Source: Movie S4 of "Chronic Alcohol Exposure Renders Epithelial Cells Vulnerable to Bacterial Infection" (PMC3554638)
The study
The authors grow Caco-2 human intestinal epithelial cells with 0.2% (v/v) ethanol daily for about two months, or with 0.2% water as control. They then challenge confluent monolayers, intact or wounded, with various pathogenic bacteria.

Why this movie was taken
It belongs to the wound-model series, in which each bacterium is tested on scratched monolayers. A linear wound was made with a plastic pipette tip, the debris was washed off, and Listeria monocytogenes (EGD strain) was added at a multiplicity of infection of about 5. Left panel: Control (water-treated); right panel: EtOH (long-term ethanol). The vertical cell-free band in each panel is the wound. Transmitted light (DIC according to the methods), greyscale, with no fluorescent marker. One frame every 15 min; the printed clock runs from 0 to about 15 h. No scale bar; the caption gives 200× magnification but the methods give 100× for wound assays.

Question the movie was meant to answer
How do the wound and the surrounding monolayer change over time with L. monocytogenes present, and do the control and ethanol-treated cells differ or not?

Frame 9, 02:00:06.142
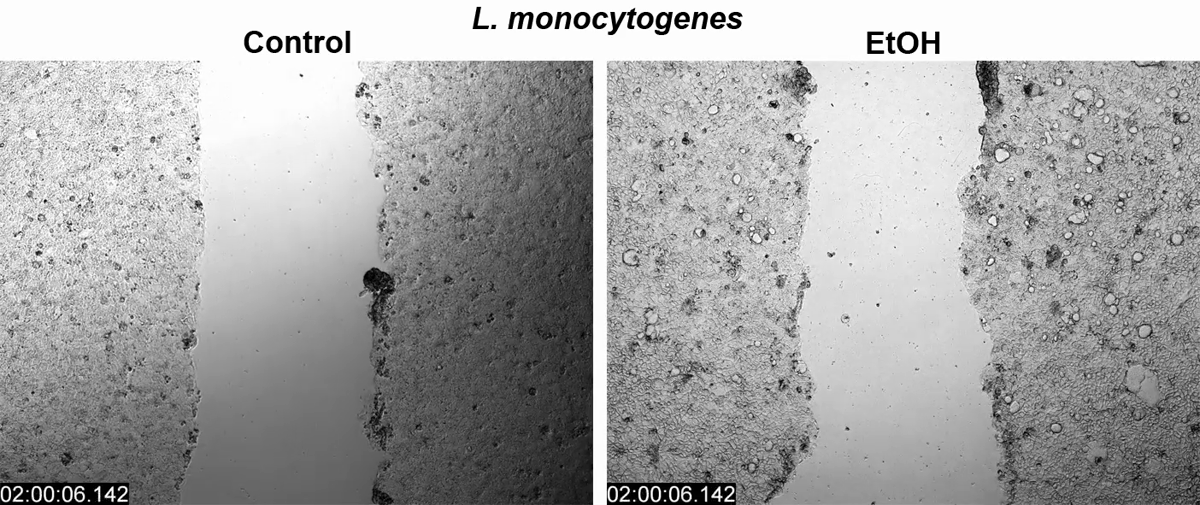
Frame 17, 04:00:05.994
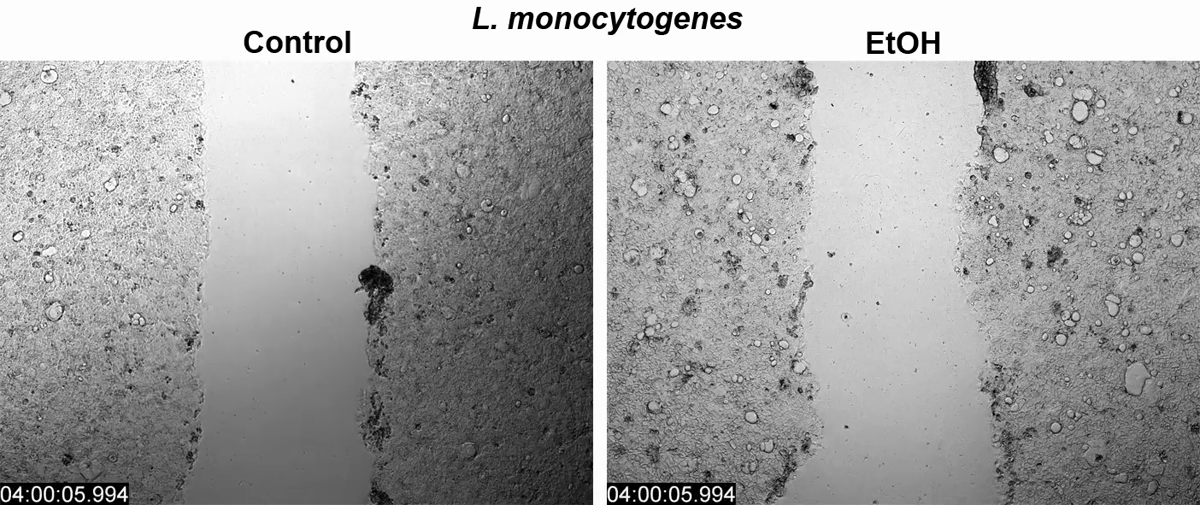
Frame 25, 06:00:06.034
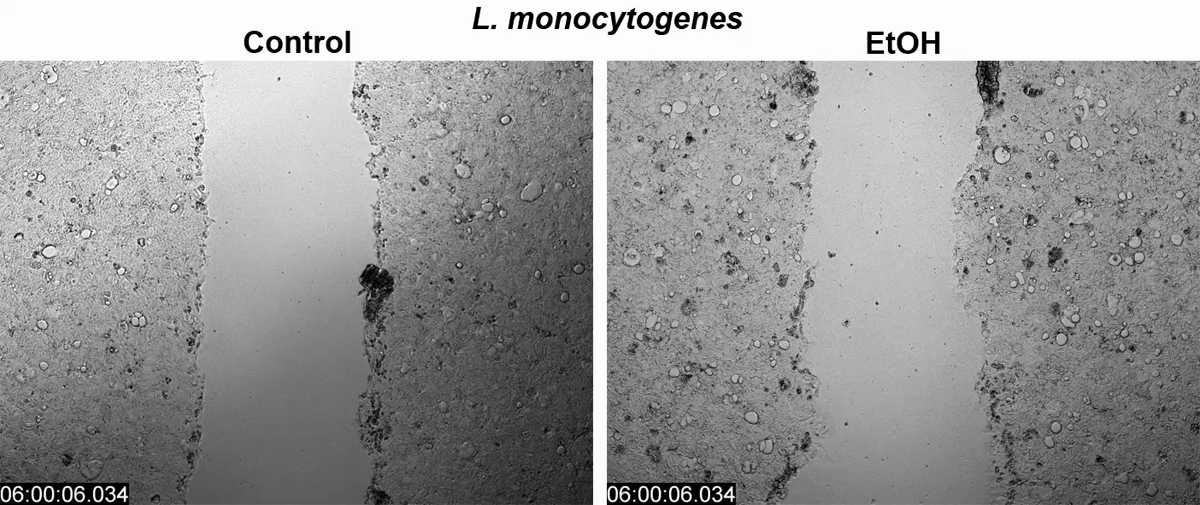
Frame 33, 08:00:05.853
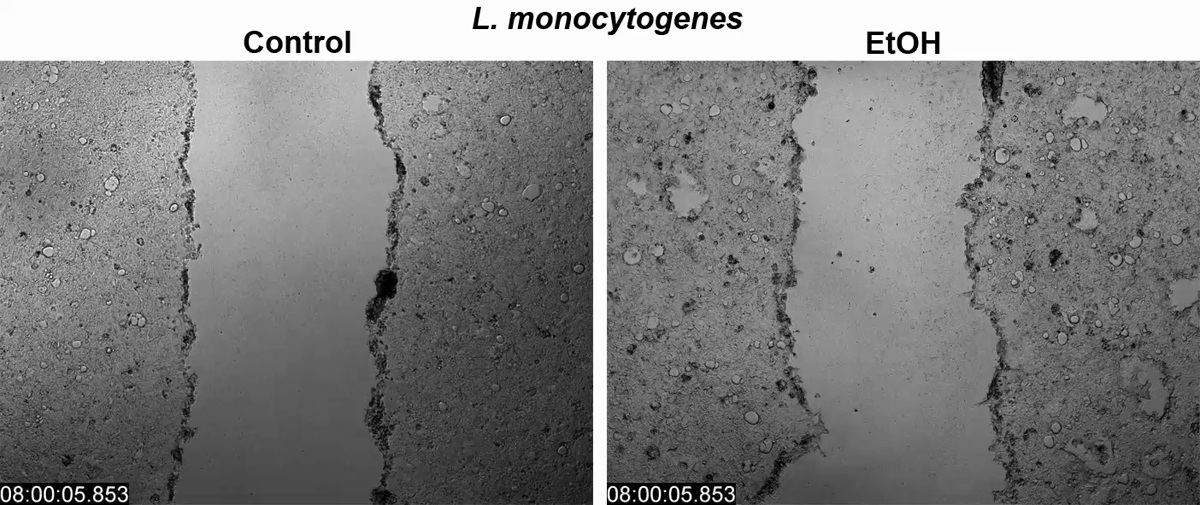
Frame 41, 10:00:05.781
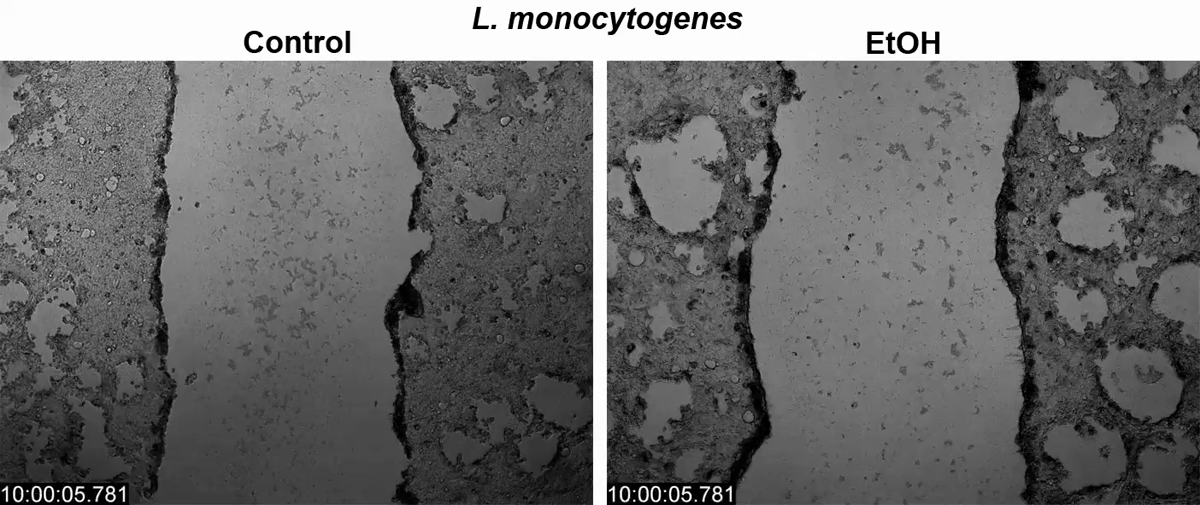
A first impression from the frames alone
Holes open preferentially where fluid domes had collapsed, while domes that stay inflated do not tear. Seen: at least five of about eight ethanol-treated holes present at 8:00 lie where a dome lost its rim and flattened one to four hours earlier. One early control hole does too. Nearby domes that stay inflated are not early tear sites. Inference: a collapsed dome leaves a poorly reattached patch or a leaky junction, and tissue tension later tears the sheet there. Dome history would then predict where the sheet breaks, and ethanol's early excess of domes could explain its earlier perforation without a change in bacterial sensitivity. Weakness: domes are numerous, so some overlap is expected by chance.

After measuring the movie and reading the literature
Infected cell sheets often tear at blisters
When Listeria destroys a sheet of gut cells, 18 of 43 hole origins lay on or beside a former or current fluid-filled blister where about four were expected by chance, but it is not shown that a blister must collapse first, or that collapse causes the tear.

Caco-2 sheets on plastic pump fluid beneath themselves and rise into domes. The reader proposed that in a Listeria-infected sheet holes begin where domes have collapsed, and that inflated domes are spared.

The key contrast does not hold across panels. A hole began at 12 of 82 collapsed domes and 9 of 93 inflated ones (sums). Only the S4 ethanol panel shows a trend, 5 of 30 against 1 of 34 (p=0.09). One reference frame misclassifies domes that collapse later; a time-resolved test was not run.

What survives is an association with dome sites. Of 43 hole origins in four Listeria panels, 18 lay within a few pixels of a dome, against about 4.2 at random positions. It is significant in both S4 panels and S7 control (6 of 10), not in S7 ethanol (3 of 9, p=0.08). For already collapsed domes alone it is 4 of 13 in S4 ethanol (0.79 expected, p=0.003-0.007), the panel the reader described. There the gallery shows about six clear collapsed domes among 13 origins, three ambiguous and four with none, with a lag of roughly 2-4 h. The median distance to a collapsed dome is not shorter than random (31.6 vs 31.9 px), so many holes have nothing to do with domes. One control hole opened beside a dome inflated until about frame 37. Drift is negligible until retraction.

Collapse alone does not tear a sheet: about half of detected domes vanish in uninfected and Pseudomonas movies with no interior holes seen.

Cause is untested. In S7 control, dead-cell dye appeared early at 4 of 8 hand-picked torn sites and 1 of 443 random discs, once without any dome. It followed collapse at one dome, coincided at a second and came first at a third. A shared cause, local infection deflating the dome and then opening the hole, is therefore at least as likely as mechanical weakening. Some S7 sites are flat patches from the start and may be pre-existing thin spots.

The ethanol link runs the wrong way in S7: 47 domes against 24, but one origin by frame 35 against seven in control, in line with the paper's dye curve. That is an intact sheet, not a wounded one.

The paper mentions neither domes nor interior holes. Listeria is known to enter where extrusion disrupts junctions, and a toxin opens focal leaks in Caco-2. I found no report tying dome sites to perforation, in a small search. Labelled bacteria, dome height and dye in replicate sheets would decide.

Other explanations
1. Common cause: local infection or cell death deflates the dome and then opens the hole. FOR: new dye at frames 25-29 at 4 of 8 hand-picked torn S7 control sites (a fifth only later) against 1 of 443 random discs and 0 of 2 untorn domes; one of the four has no dome (65,173); dye at 553,378 came before collapse. AGAINST: at 182,178 dye followed collapse by over an hour; four of the eight had no dye in that window. 0.40. 2. Dome sites are weak whether inflated or collapsed. FOR: the pooled 12/82 vs 9/93 and equal hits in S4 control and S7 control. AGAINST: the S4 ethanol trend (5/30 vs 1/34), and the two S7 domes that deflated after the reference frame but before opening. 0.30. 3. Pre-existing thin or bare patches: 153,315 and 312,237 in S7 control are smooth and flat from the first frames; 1140,378 in S4 ethanol shows a smooth area at frame 5. 0.20 for a substantial share of holes. 4. Chance: weak overall, not excluded for S7 ethanol. 0.15-0.20. 5. Ethanol's dome excess explains earlier perforation: S7 is against it; 47 vs 24 domes detected, yet by frame 35 only 1 ethanol origin vs 7 control origins outside lamp shadow. S7 is an intact sheet, so this does not strictly test the wounded one. 0.05. Rivals overlap and do not sum to one.

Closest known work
Nearest opened: PMC2869327 (passages): Listeria enters polarised sheets where extrusion reorganises junctions and exposes E-cadherin and c-Met. Same: a local junction defect sets the infection site. Differs: extrusion, no domes, no tearing. PMC8402498 (passages): E. coli haemolysin opens focal leaks in Caco-2 that begin with junction opening and single-cell loss and grow to lesions. Differs: other organism, no dome history. PMC4472510 (passages): listeriolysin O lowers Caco-2 resistance and rearranges junctions; passages returned do not link this to domes. PMC10690596 (keyword search, no match; abstract): dome cells are stiffer and under tension correlated with stiffness; no collapse or hole. PMC13469578 (abstract only): spontaneous holes at stress points in uninfected MDCK sheets. What is left as new: only the spatial link between dome sites and later perforation under Listeria.

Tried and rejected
Not run: a time-resolved risk comparison of collapsed and inflated domes, needed because one reference frame misclassifies late collapses; dome suppression, attachment or junction stains and labelled bacteria cannot be had from these movies. First dome tracker missed domes on the bright left side. Smooth-patch detector gave many false patches and no significant contrast. A strict dye threshold missed visible staining and was replaced by a lower one with random discs; the 8 torn and 2 untorn sites were hand-picked. My first draft said 5 of 8 sites gained dye; by the criterion used for the random discs it is 4 of 8. Automatic hole counting failed in S3, so the lack of holes there rests on viewing. Three S7 control origins (438,274; 359,408; probably 109,464) are lamp-shadow artefacts and were kept in the test. Smooth patches count as domes when rimmed by the detector. Cut-offs were set after viewing and not corrected for multiple tests. One movie per condition, so holes in one sheet are not independent replicates.

